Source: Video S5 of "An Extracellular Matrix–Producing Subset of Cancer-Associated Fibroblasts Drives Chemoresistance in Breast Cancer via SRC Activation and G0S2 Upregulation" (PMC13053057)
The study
The authors grow human triple-negative breast cancer cells in a 3D collagen gel inside microfluidic tumor-on-chip devices, alone or with primary fibroblasts from patients' breast tumors, add chemotherapy drugs and film the cells live.

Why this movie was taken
It is the cancer-cell-only condition with paclitaxel, paired with a movie of the same drug with fibroblasts present. MDA-MB-231 cells are in type I collagen (2.3 mg/mL) with 1 µM paclitaxel; no fibroblasts were added. Grey is transmitted light. Red is CellTrace Yellow, a dye used to prestain the cancer cells. Green is CellEvent Caspase-3/7, a reagent in the medium that reports caspase-3/7 activity, used as a sign of apoptosis. Single panel, 5x objective. The printed clock runs from 0.0 to 70.0 h over 71 frames, so about 1 h per frame (the methods give acquisition every 30 min; the caption gives 72 h). Scale bar 100 µm.

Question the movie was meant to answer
How do the cancer cells, and their red and green signals, behave over about three days in paclitaxel without fibroblasts?

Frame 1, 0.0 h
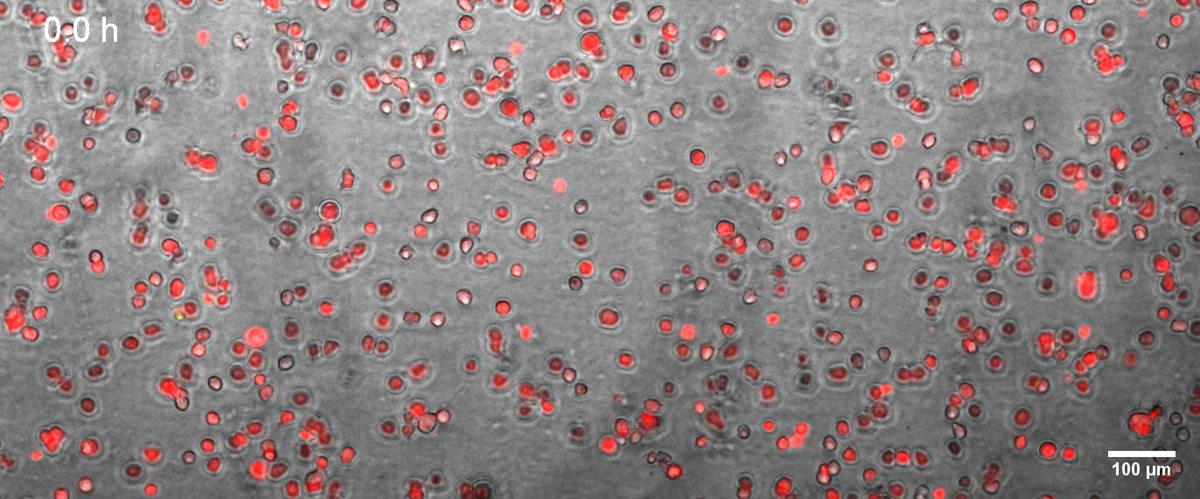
MDA-MB-231 cells are mesenchymal-like breast cancer cells that normally spread along collagen fibres, migrate and divide roughly every one to two days. Here they sit alone in a type I collagen gel, with no fibroblasts to remodel the matrix or send survival signals. Paclitaxel binds β-tubulin and stabilises microtubules, so a cell entering mitosis cannot build a working spindle. In other work such cells arrest rounded, then either die or slip out of mitosis, often multinucleated. Because damage depends largely on entering mitosis, an unsynchronised population should respond over many hours. CellEvent reports that outcome when caspase-3/7 cuts its DEVD peptide and frees a dye that binds DNA.

At the start the population looks recently embedded and almost entirely non-apoptotic. Nearly all cells are round, single or in small clumps, and lie at several depths, with only an occasional slightly elongated one. This roundness probably reflects cells that have not yet spread after seeding, rather than mitotic arrest, which could not synchronise so many cells at once. Most carry CellTrace, unevenly; a few unlabelled or shrivelled bodies may be poorly stained or already dead. Caspase signal is confined essentially to one small spot beside a cell, probably an apoptotic fragment, giving a low baseline against which drug-induced death can be judged.

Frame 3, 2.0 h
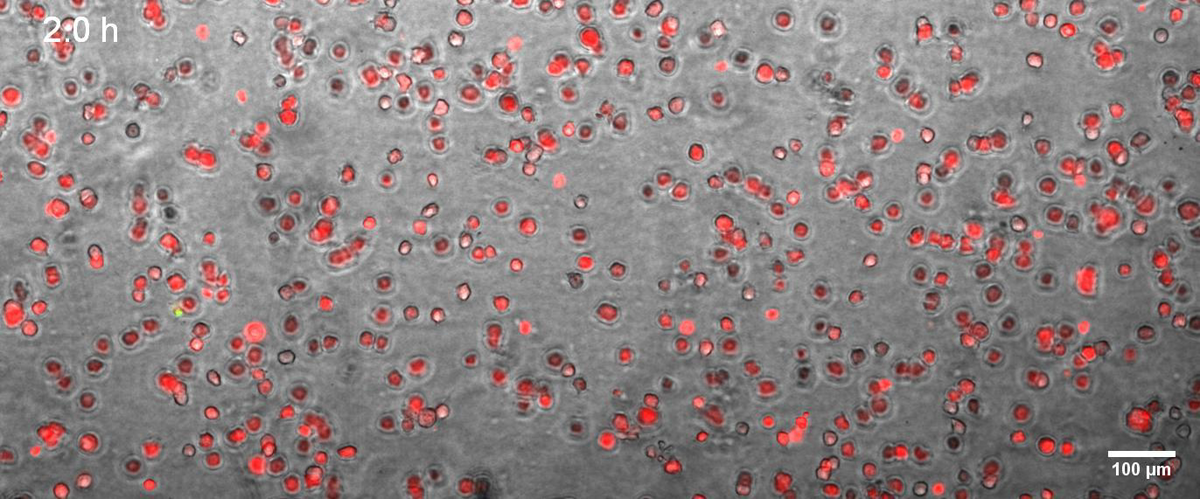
The population is still in its lag phase: two hours in paclitaxel have produced no visible wave of death. Nearly every cell keeps its place, rounded body and CellTrace label. The only clear CellEvent signal is still the spot beside one cell, which looks somewhat brighter from 1 h on. Caspase activity there is therefore confined to a body that was already dying at the start, and its early timing argues against a drug effect.

Some cells do change their outlines: a few become slightly angular or bumpy, and one in a bright clump puts out a small knob. This is probably cortical actomyosin activity, as blebs or first attempts to grip collagen, but the resolution cannot separate these from early injury. Paclitaxel presumably already stabilises microtubules in many cells. Interphase cells tolerate this for hours, and only a small fraction would be expected to enter mitosis in so short a time, so the silence does not indicate resistance.

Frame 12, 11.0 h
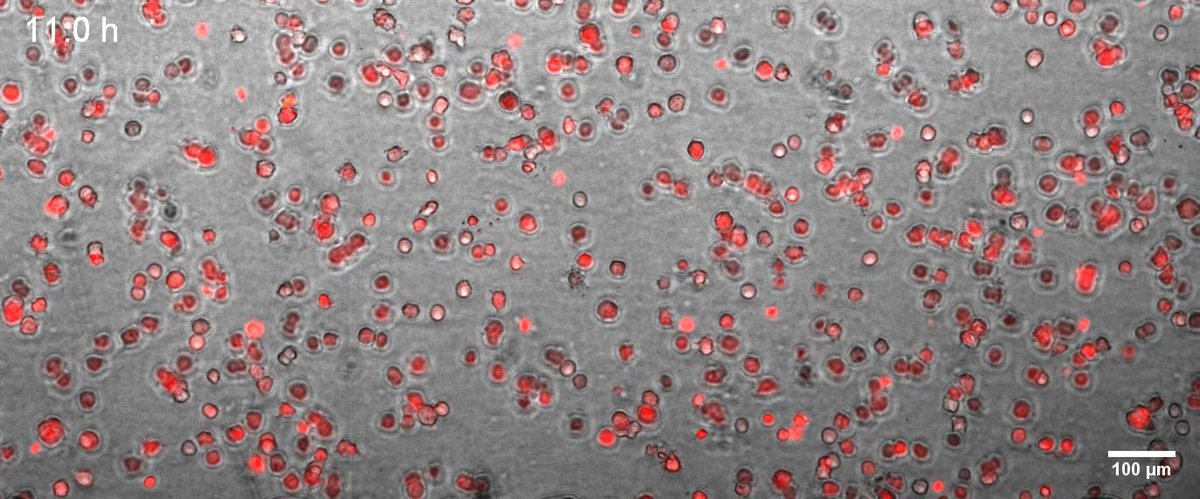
The population is leaving its lag phase one cell at a time. Most cells stay round, labelled and in place, but a scattered minority become lumpy or ragged. Several members of clumps roughen late in the interval, and one isolated cell near mid-field has a granular, broken outline by 11 h, which suggests blebbing and early fragmentation. A few of these cells probably reached mitosis with drug-stabilised microtubules, but vigorous non-lethal blebbing or injury from embedding could look similar.

Caspase activation remains rare. One CellTrace-labelled cell in a pair gains CellEvent signal from about 4–5 h and keeps it to 11 h, the clearest new apoptosis candidate. Most ragged cells lack detectable signal, so their deaths, if they are deaths, may be caspase-independent or below detection. The original spot fades almost completely, probably as its dye-bound DNA degrades or disperses, so an apoptotic body can later drop out of the count. Cells still neither spread nor migrate appreciably.

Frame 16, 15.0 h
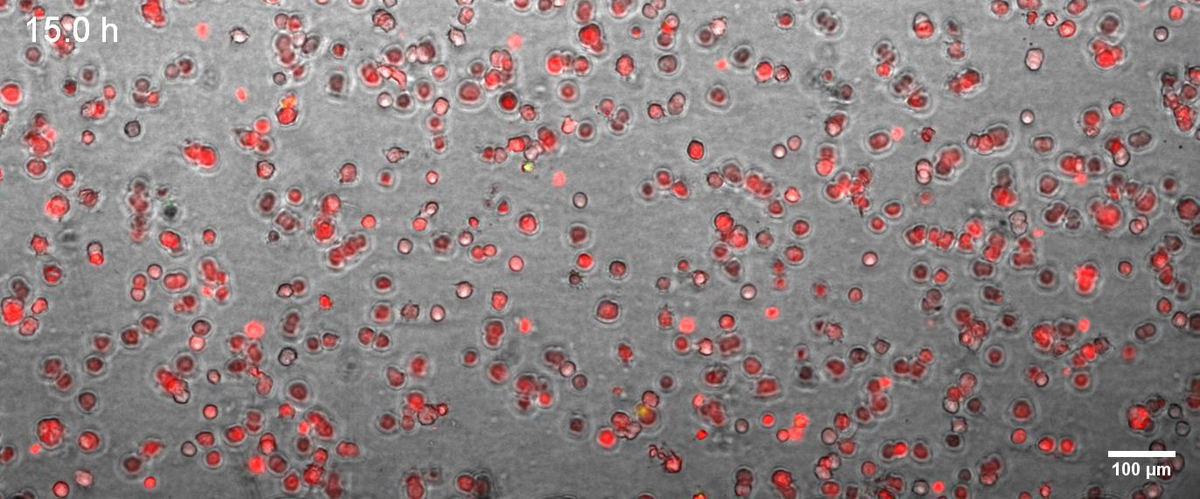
Paclitaxel-treated cells are now dying sporadically and quickly, still without synchrony. One isolated cell in the right half stays smooth and round until 13 h, then by 14 h is a small, dark, condensed remnant. A neighbour above crumples in the same hour. Such abrupt collapse after hours of stability fits commitment to apoptosis, when caspases and actomyosin contraction dismantle the cell, yet neither shows clear CellEvent signal. Their caspase activity may be brief or too weak to detect, or they may die another way.

CellEvent does appear at two new sites: a CellTrace-labelled cell in a lower clump, faint at 13 h, brightest at 14 h and dimmer by 15 h, and a small body beside an upper clump from 14 h. The earlier positive cell persists.

A few other cells become two-lobed, including a pale one by 15 h. Abnormal division or mitotic slippage is possible, but large blebs could look the same. Most cells remain round, labelled and stationary, so the majority have not yet died.

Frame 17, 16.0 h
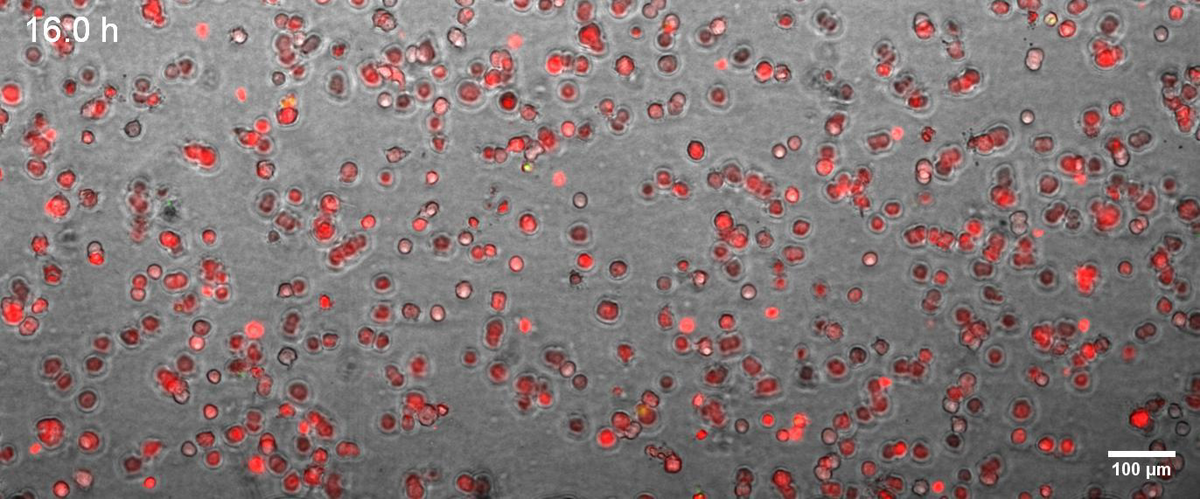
Several more cells enter the execution phase of death within this single hour, each while its immediate neighbours stay intact. In the upper left, a CellTrace-labelled member of a trio and a nearby labelled cell, both smooth at 15 h, are ragged and surrounded by small particles by 16 h. In a clump below them, one cell turns from smooth to lobed. Near the lower right edge, a labelled cell shrinks into a compact, brighter body, probably because water loss concentrates its dye. Blebbing, shedding and shrinkage fit apoptosis, in which caspase-activated ROCK1 is known to drive actomyosin contraction.

CellEvent still lags behind these shape changes: the newly ragged cells show no clear signal, while a small body near the upper right edge becomes positive and the established sites persist. Reporter cleavage and DNA binding may need more time, or these deaths may be caspase-independent. Such scattered timing fits cells reaching a drug-sensitive state individually, although mitosis itself cannot be resolved here. Most cells remain round and labelled.

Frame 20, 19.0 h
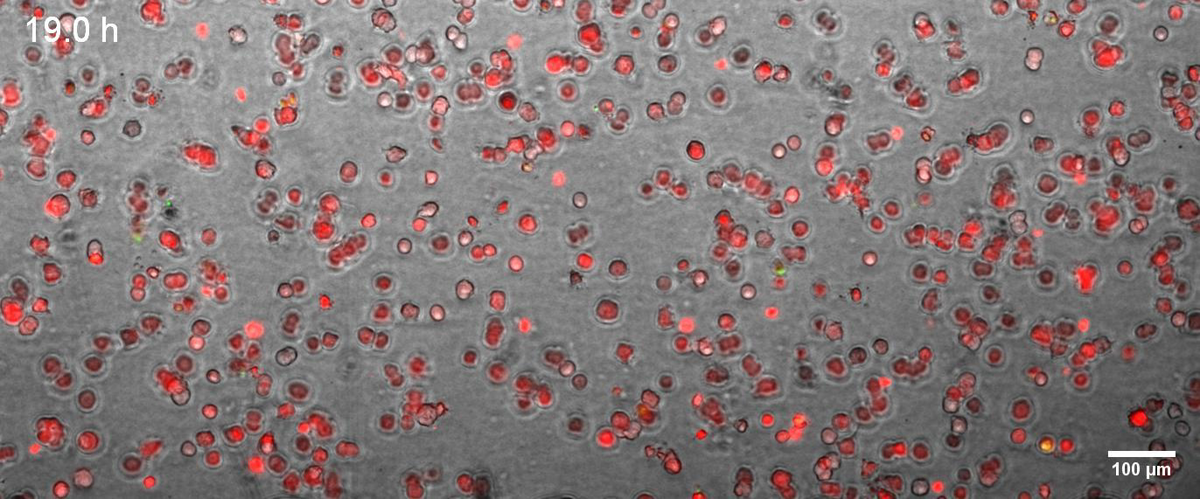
Apoptosis continues one cell at a time, and caspase activity now becomes detectable at several new sites. The lowest member of a vertical clump in the left third, already fuzzy-edged and losing CellTrace since about 13 h, has lost nearly half its dye when CellEvent appears at 18 h, and it keeps that signal at 19 h. Here shape loss precedes the reporter by about five hours, consistent with the delay suggested earlier. New signal also appears in a clump right of centre, faint at 17 h and clear from 18 h, and in a labelled cell near the lower right by 19 h.

Just below that vertical clump, a smooth, pale cell beside a pair bursts into small vesicles between 17 and 18 h, leaving a compact body without clear signal. Another pale cell right of centre is a dark, broken remnant by 19 h. CellEvent therefore still misses some deaths, or they use another route.

In the upper left, the pair member that has been weakly positive since 4–5 h flares at 17–18 h and then dims sharply by 19 h. The flare probably marks its final breakdown, so one cell can pass through a long faint phase and a short bright one, and a single time point cannot count all deaths. Most cells remain round, labelled and unspread.

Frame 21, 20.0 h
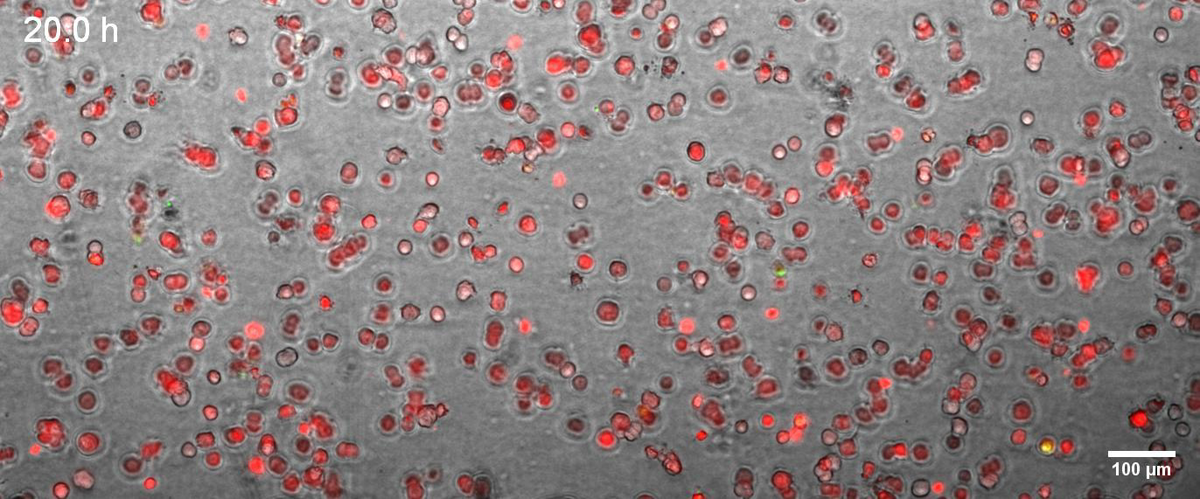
Apoptosis keeps spreading cell by cell, and one cell shows caspase activity building up. The round, CellTrace-labelled cell near the lower right that turned positive by 19 h gains CellEvent signal by 20 h, while its labelled neighbour stays negative. It has not visibly fragmented, so here the reporter precedes overt breakdown, whereas in earlier cells shape loss came first or alone. The order probably varies with reporter uptake, caspase level and how quickly the cortex contracts.

Shape changes continue without clear new signal. In the right half, a smooth pale cell left of the large bright clump shrinks to a small, dark-rimmed body within the hour, and another pale cell beside a labelled partner also contracts, consistent with apoptotic water loss. A pale cell at the bottom of a lower-right clump becomes lobed, probably by blebbing, although abnormal division cannot be excluded. The upper-left pair member fades to near baseline after about 15 h of detectable signal, so a positive cell can stay visible for many hours and then be lost from the count within two or three. Most cells remain intact and unspread.

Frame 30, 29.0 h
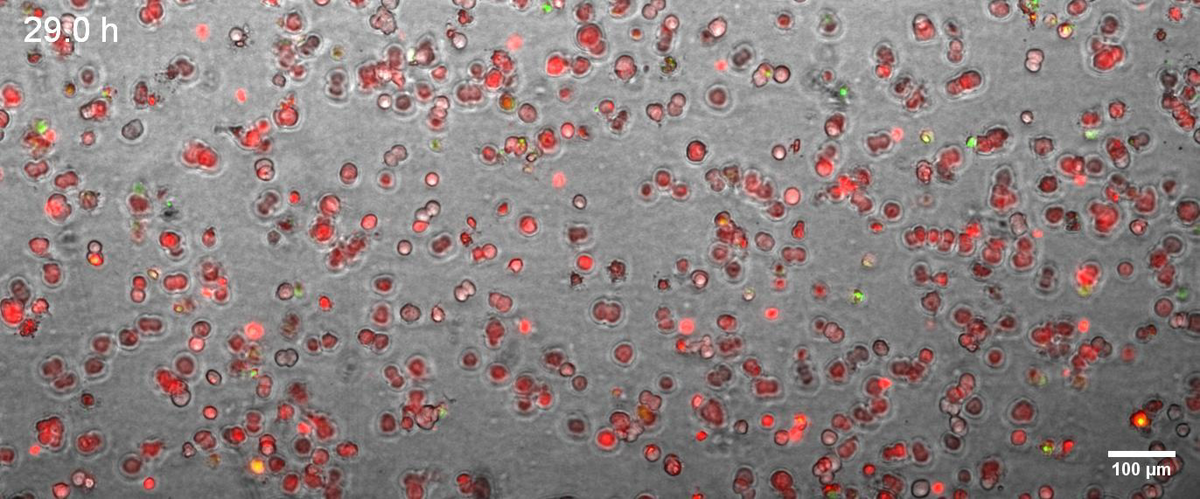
Death is accelerating as more of the asynchronous population reaches the execution phase. Caspase-positive sites rise from roughly five to ten at 20 h to about 35–50 by 29 h, depending on how faint a body is counted, and they are scattered across the gel, many as small or faint bodies beside clumps. Untreated cells in the study's companion movie carry only a few positive sites at this hour, so the drug probably drives most of this.

The reporter often trails shape change by hours. The labelled cell near the lower right edge, probably the one that shrank by 16 h, gains CellEvent only from about 22–23 h and stays compact. In the right third, a cell already ragged at 20 h has a bright caspase-positive body beside it by 28 h. The cell positive since 19 h instead breaks up and dims.

A few round cells become smoothly two-lobed, one by 22 h and still so at 29 h. Its stability argues against transient blebbing and suggests abnormal division or slippage, though nuclei are unresolved. Most cells remain intact and unspread.

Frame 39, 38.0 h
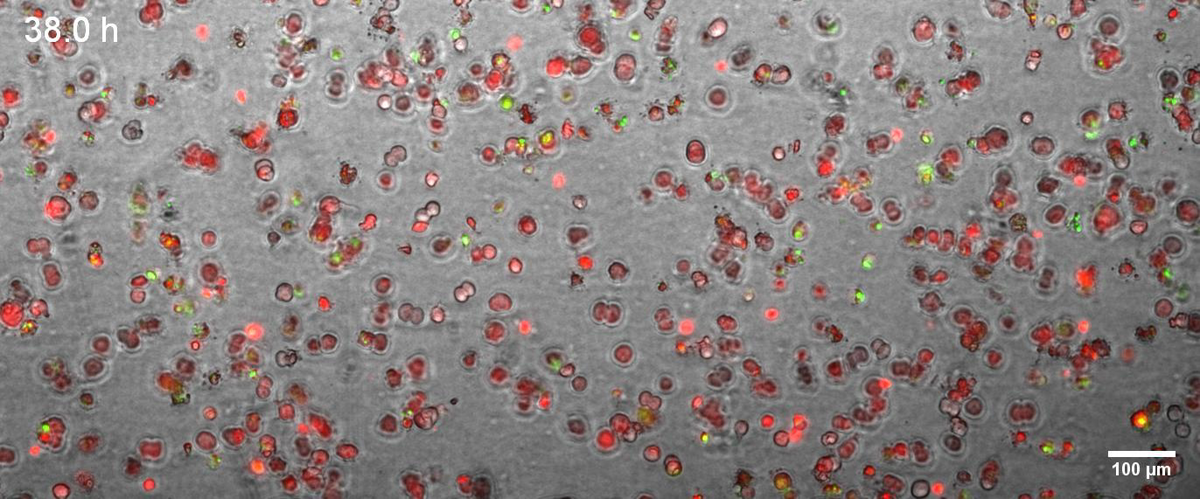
Death keeps accelerating. Caspase-positive sites have more than doubled since 29 h, to about 90–120, and lie throughout the gel, mostly in or beside ragged cells. By 38 h the exposure approaches or exceeds a typical doubling time, so many more cells have probably attempted mitosis on stabilised microtubules.

In the left third, the usual order is now clear. The upper cell of a pair is ragged and shedding particles by 32 h, then CellEvent-positive by 34 h. A pale cell below a labelled clump crumples by 34 h and is clearly positive by 38 h. A bright labelled cell is ragged by 32 h but turns positive only around 36–38 h. This lag of hours weakens my suggestion that early reporter-negative deaths were caspase-independent, although an isolated cell fragmented by 34 h still shows little signal.

Two smoothly two-lobed cells also break down, one by 34 h and a pale one by 38 h. They may have died after failed division, but their nuclei are unresolved. Many cells remain round, intact and unspread.

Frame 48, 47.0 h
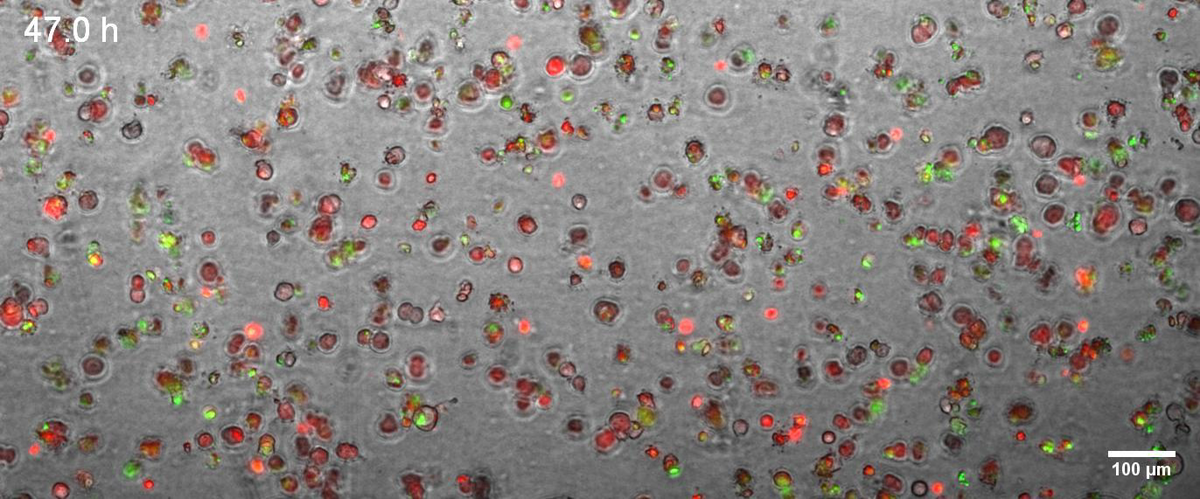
Death now reaches most neighbourhoods of the gel: caspase-positive sites have risen well beyond the 38 h level, and many clumps carry signal in or beside a ragged member. In the right third, a granular cell with little CellEvent signal at 38 h brightens over 41–44 h and stays bright, again placing shape loss hours before the reporter.

Two-lobed cells keep failing. Nearby, two that hold smooth outlines for hours turn ragged around 46–47 h, and a third condenses by 47 h. This fits delayed death after abnormal division or slippage, though long-lived doublets or touching cells could look the same.

Some dying cells swell instead. In a clump in the lower left third, one balloons into a pale, clear-rimmed sphere by 41 h, with caspase signal inside by 44 h, probably secondary necrosis as the membrane loses volume control. A rough cell in the right third becomes round and smooth by 44 h without signal, so roughening alone does not prove death. A dwindling set of round cells remains intact.

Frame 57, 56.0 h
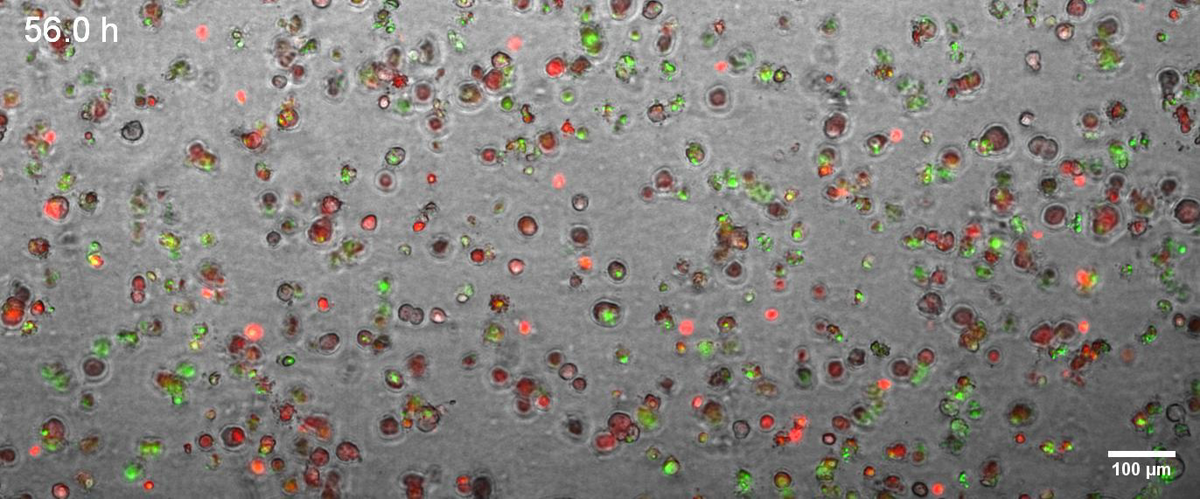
Death has spread into much of the remaining intact population, and caspase-positive sites still increase across the gel, though more slowly than before. In the lower left third, a labelled cell keeps its rounded body until 53 h, then by 54 h is a ragged, shrunken remnant shedding particles, still without clear CellEvent at 56 h. Two stacked bodies nearby, already rough by 48–50 h, turn positive from about 52–54 h, repeating the reporter lag. Near mid-field, however, a cell gains signal around 50–52 h while its outline stays round, so caspase activation need not produce fragmentation at once.

The ballooned cell shrinks gradually after 50 h, and its CellEvent signal contracts and fades to a faint patch by 56 h. This fits membrane failure and loss of contents in secondary necrosis.

A pale, round cell in the right third becomes smoothly two-lobed around 53 h and stays so, suggesting late abnormal division or slippage. Two older doublets in the left third remain intact; one of them has been a touching pair since 0 h, so this shape alone neither proves failed division nor predicts prompt death. Some round survivors remain, still unspread.

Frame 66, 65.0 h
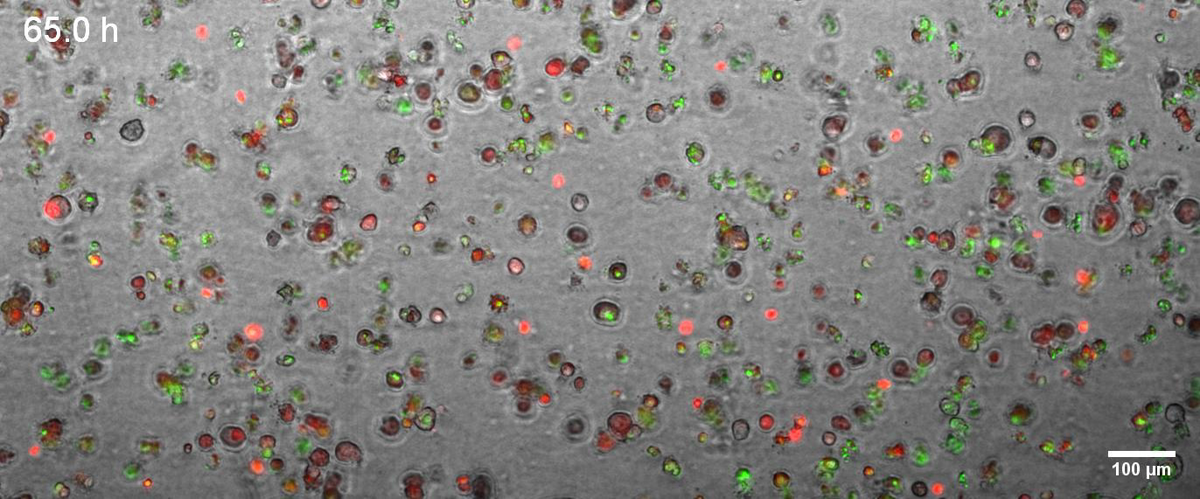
Paclitaxel-exposed survivors keep dying individually, but total caspase-positive signal levels off near 62 h and begins to slip by 65 h, probably because fewer intact cells remain and older apoptotic bodies fade. In the left third, for instance, a bright CellEvent body dims markedly by 65 h, so signal at one time increasingly understates cumulative death.

Reporter timing still varies. In the lower right, a small CellTrace-labelled cell stays round until 59–60 h, then is broken and CellEvent-positive by 62 h. A nearby labelled cell condenses by 58 h but turns positive only around 64 h. Another neighbour crumples around 60 h without clear signal.

Both long-lived doublets in the left third fail at 57–58 h, so their stability was a delay rather than escape: the pale one turns ragged, and in the original touching pair the lower member shrinks and sheds particles while its partner stays smooth. In the right third, one lobe of the pale two-lobed cell collapses into a dark, condensed remnant by 62 h and gains CellEvent from about 63–65 h, while the other lobe stays round. The lobes therefore probably behave as separate cells or compartments. A labelled cell near the left edge loses the CellEvent flecks it carried at 56 h while rounding into a larger, clear-rimmed sphere, possibly secondary necrosis. Remaining round cells stay unspread; persistence does not prove they are viable.

